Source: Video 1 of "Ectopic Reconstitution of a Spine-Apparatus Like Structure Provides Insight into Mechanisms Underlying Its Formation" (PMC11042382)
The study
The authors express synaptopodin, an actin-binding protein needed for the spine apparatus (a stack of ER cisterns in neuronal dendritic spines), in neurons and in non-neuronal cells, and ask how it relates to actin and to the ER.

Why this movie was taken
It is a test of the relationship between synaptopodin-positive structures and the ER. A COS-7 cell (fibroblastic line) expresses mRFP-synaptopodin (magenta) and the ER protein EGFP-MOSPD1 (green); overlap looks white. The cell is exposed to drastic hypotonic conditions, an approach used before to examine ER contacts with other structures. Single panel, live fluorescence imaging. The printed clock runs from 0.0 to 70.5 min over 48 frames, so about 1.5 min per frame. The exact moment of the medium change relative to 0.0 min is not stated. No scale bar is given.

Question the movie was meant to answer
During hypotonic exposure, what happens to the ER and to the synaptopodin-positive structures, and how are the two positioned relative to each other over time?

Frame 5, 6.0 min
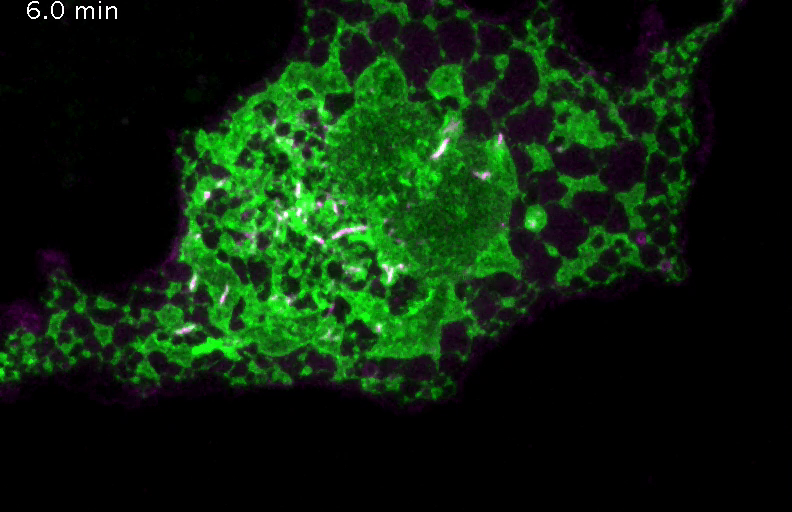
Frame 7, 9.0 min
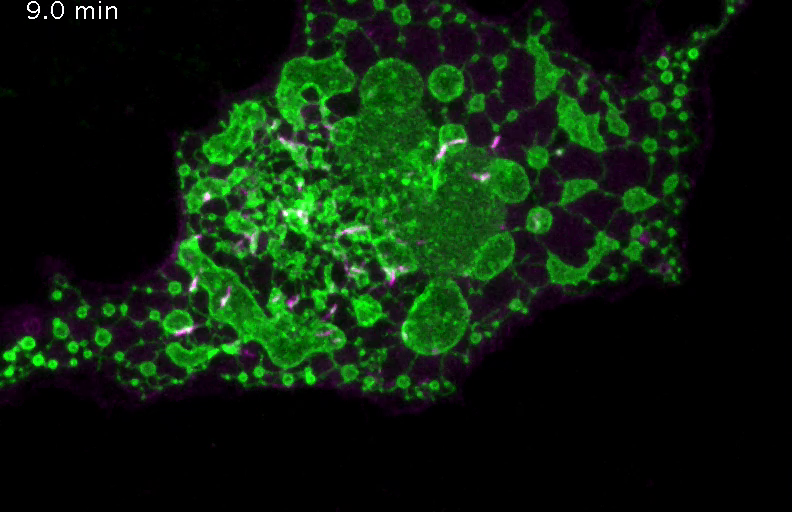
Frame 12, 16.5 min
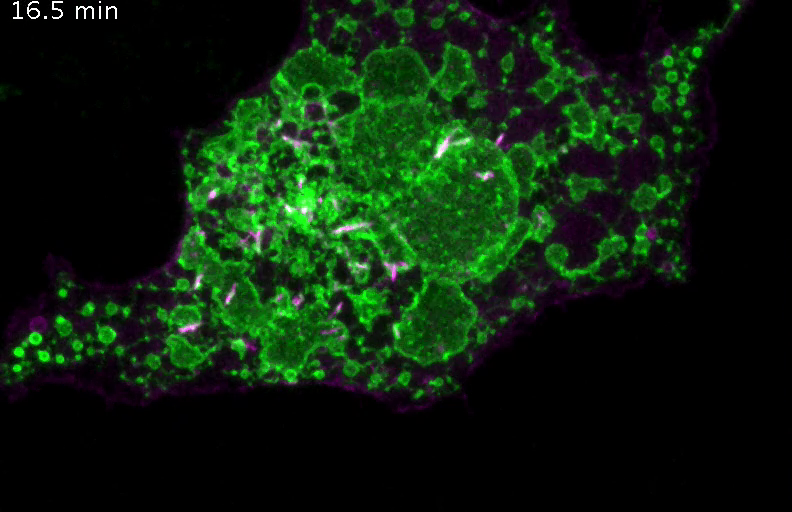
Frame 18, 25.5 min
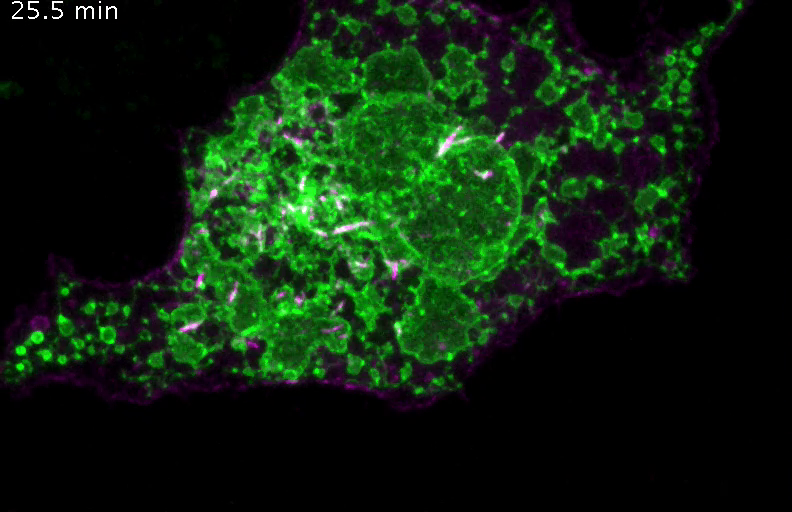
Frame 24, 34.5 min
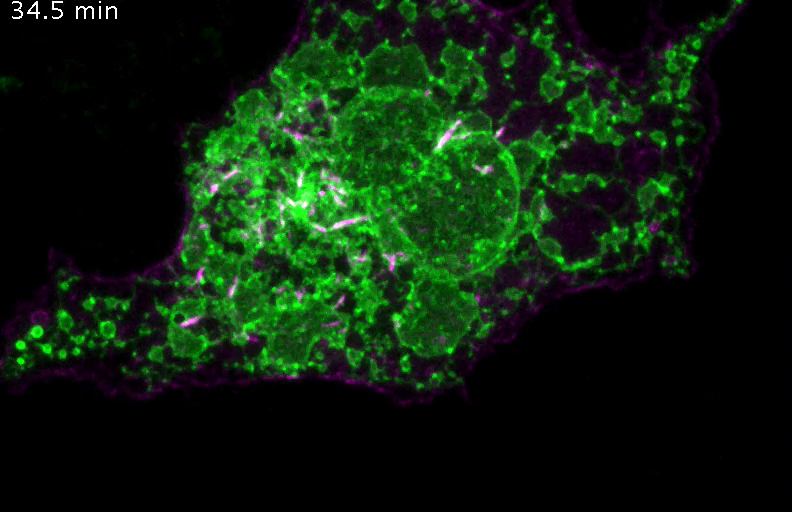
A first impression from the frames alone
A dense ER patch with synaptopodin on it resists vesiculation through the first swelling and much of the second. Seen: while nearby ER opens into gaps, cisternae and vesicles, this very bright patch stays compact from about 6 min, with the same short rods against it. It fades in basal focus at 40.5 min, returns at 42 min, and only loosens into vesicles near the end. Known: synaptopodin is needed for the stacked ER of the spine apparatus. Inference: actin-synaptopodin may hold ER cisternae too tightly packed to inflate, which would make this a swelling-resistant, spine-apparatus-like stack in a non-neuronal cell. Alternatives: organised smooth ER caused by EGFP-MOSPD1 overexpression, crowding near the centrosome or Golgi, or unresolved small vesicles.

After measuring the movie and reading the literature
A bright ER clump outlasts the first swelling
In one swollen cell, one bright clump of endoplasmic reticulum near the nuclei stayed dense while equally bright regions opened up, but what the clump is was not tested and the evidence goes against a spine-apparatus-like stack held shut by synaptopodin.

Untested first: there is no z-stack, luminal marker, electron microscopy of this patch or cell without synaptopodin, and the only other movie is an unswollen EM volume. All that follows concerns one patch in one cell.

As this COS-7 cell swells, most ER breaks into cisternae and vesicles, but one mass left of the nuclei remains dense. Tracked by the synaptopodin rod on it, it keeps a mean green value near 210 to 39 min while surrounding ER falls from 190 to 119. Its relative brightness rises from about 1.1 to 1.75, and past 2 later. Starting brightness does not explain this: of 12 other central regions equally bright at 0 min, none stayed within 90% of it at 39, 54 or 64.5 min. This part of the observation stands.

Three things limit it. The patch occupies only part of the cell's depth: it vanishes at 40.5 min and, unmentioned by the reader, at 46.5-52.5 min, then returns in one frame. In the lower plane its rod is still sharp, with ordinary vesicles against it. Its centre is display-saturated, so stacked cisterns and unresolved vesicles would look alike. At the start it was not a distinct object. The final loosening does not follow focus, so it may be real or bleaching.

The proposed mechanism is not supported. ER beside other synaptopodin rods is slightly brighter than its own surround in 120 of 164 repeat observations, which favours a modest association. But this excess is small, was present before swelling and does not grow. About half of the patch core has little synaptopodin. Most tellingly, the published paper says MOSPD1, the marker used here, is excluded from spine-apparatus-like stacks; the preprint shows its relative VAPB bright beside a stack. A MOSPD1-bright core is the reverse of what a stack predicts. The caveat is that those stacks used ER-anchored synaptopodin, whereas free synaptopodin does place actin between apposed cisterns in EM.

I favour crowded juxtanuclear ER, with overexpression-induced organised ER as main rival; the authors saw such ER with another construct when actin was abolished. Uneven swelling is expected, because vesicle size depends on starting ER shape. Both identities are inferred. Its persistence counts against simple crowding, so some real local resistance is likely.

The paper counts synaptopodin-ER contacts and does not describe the patch. What remains new is one persistent ER region of unknown nature. Decisive tests are unclipped z-stacks through swelling, and cells with MOSPD1 alone.

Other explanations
1. Organised smooth ER (OSER) from weak homotypic interactions of overexpressed EGFP-MOSPD1, about 22%. For: bright, compact, a core with little synaptopodin; MSP domains can dimerise; the authors saw OSER-like ER with another ER construct when actin was abolished. Against: not discrete at 0 min, irregular outline, no whorl resolved.
2. Synaptopodin-actin stack resisting inflation, about 8%. For: rods lie on the patch (ER beside them 129-222, mostly above 160); the authors' EM shows actin between apposed cisterns; ER beside other rods is slightly brighter than its own surround in 120 of 164 rod observations over 7 frames (repeat observations of the same rods, one cell). Against: that excess is small (6-13 grey levels), is already 10.5 at 0 min and does not grow with swelling; no other region matches the patch; 44-65% of the in-focus core in sampled frames 5-44 has low red; MOSPD1 is excluded from synaptopodin-ER stacks. Caveat: that exclusion was tested with ER-anchored, not free, synaptopodin.
3. Crowding specifically at the Golgi or centrosome, about 8%. For: juxtanuclear, beside a ring of synaptopodin around an ER-poor zone. Against: no marker.
4. Focus or clipping alone, about 2%. Against: equally bright regions in the same plane open.

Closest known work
Nearest: PMC11753949 (published version, opened). Same experiment and movie; reports contact retention, MOSPD1 exclusion from synaptopodin-ER stacks, and OSER-like ER when actin is abolished. What is left as new: one MOSPD1-bright ER region that outlasts swelling in one cell, not described there.
PMC11042382 (source preprint, opened): same, without the MOSPD1 exclusion. PMC11069511 (opened, passages): hypotonic ER vesicle size depends on starting ER shape, so uneven swelling is expected; no synaptopodin. PMC6733880 (opened, passages): reversible ER swelling; no resistant patch in the passages read. PMC8306308 (opened): MOSPD1 is an ER MSP-domain protein. PMC2737311 and PMC8430881 (not opened, abstract in search only): OSER from overexpressed ER proteins.

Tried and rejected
Splices or repeated frames: every consecutive pair differs (mean 4.5-12.3). Bleaching as cause of the losses at 40.5 and 46.5-52.5 min: rejected, the signal returns. Red bleed-through making the patch: rejected, 44-65% of the in-focus core has low red in sampled frames 5-44. Patch bright only because it began bright: rejected, 0 of 12 matched windows persist. My earlier reading that the final loosening is mostly focus: withdrawn, detrended rho is 0.05 in frames 37-48. The pooled late correlation of 0.96 includes shared decline; frame-to-frame changes in frames 28-48 give only 0.44, P 0.05. Rods as general protectors: small constant excess only. Core texture was not analysed because it is clipped. Searches found no report of synaptopodin making ER resist swelling.

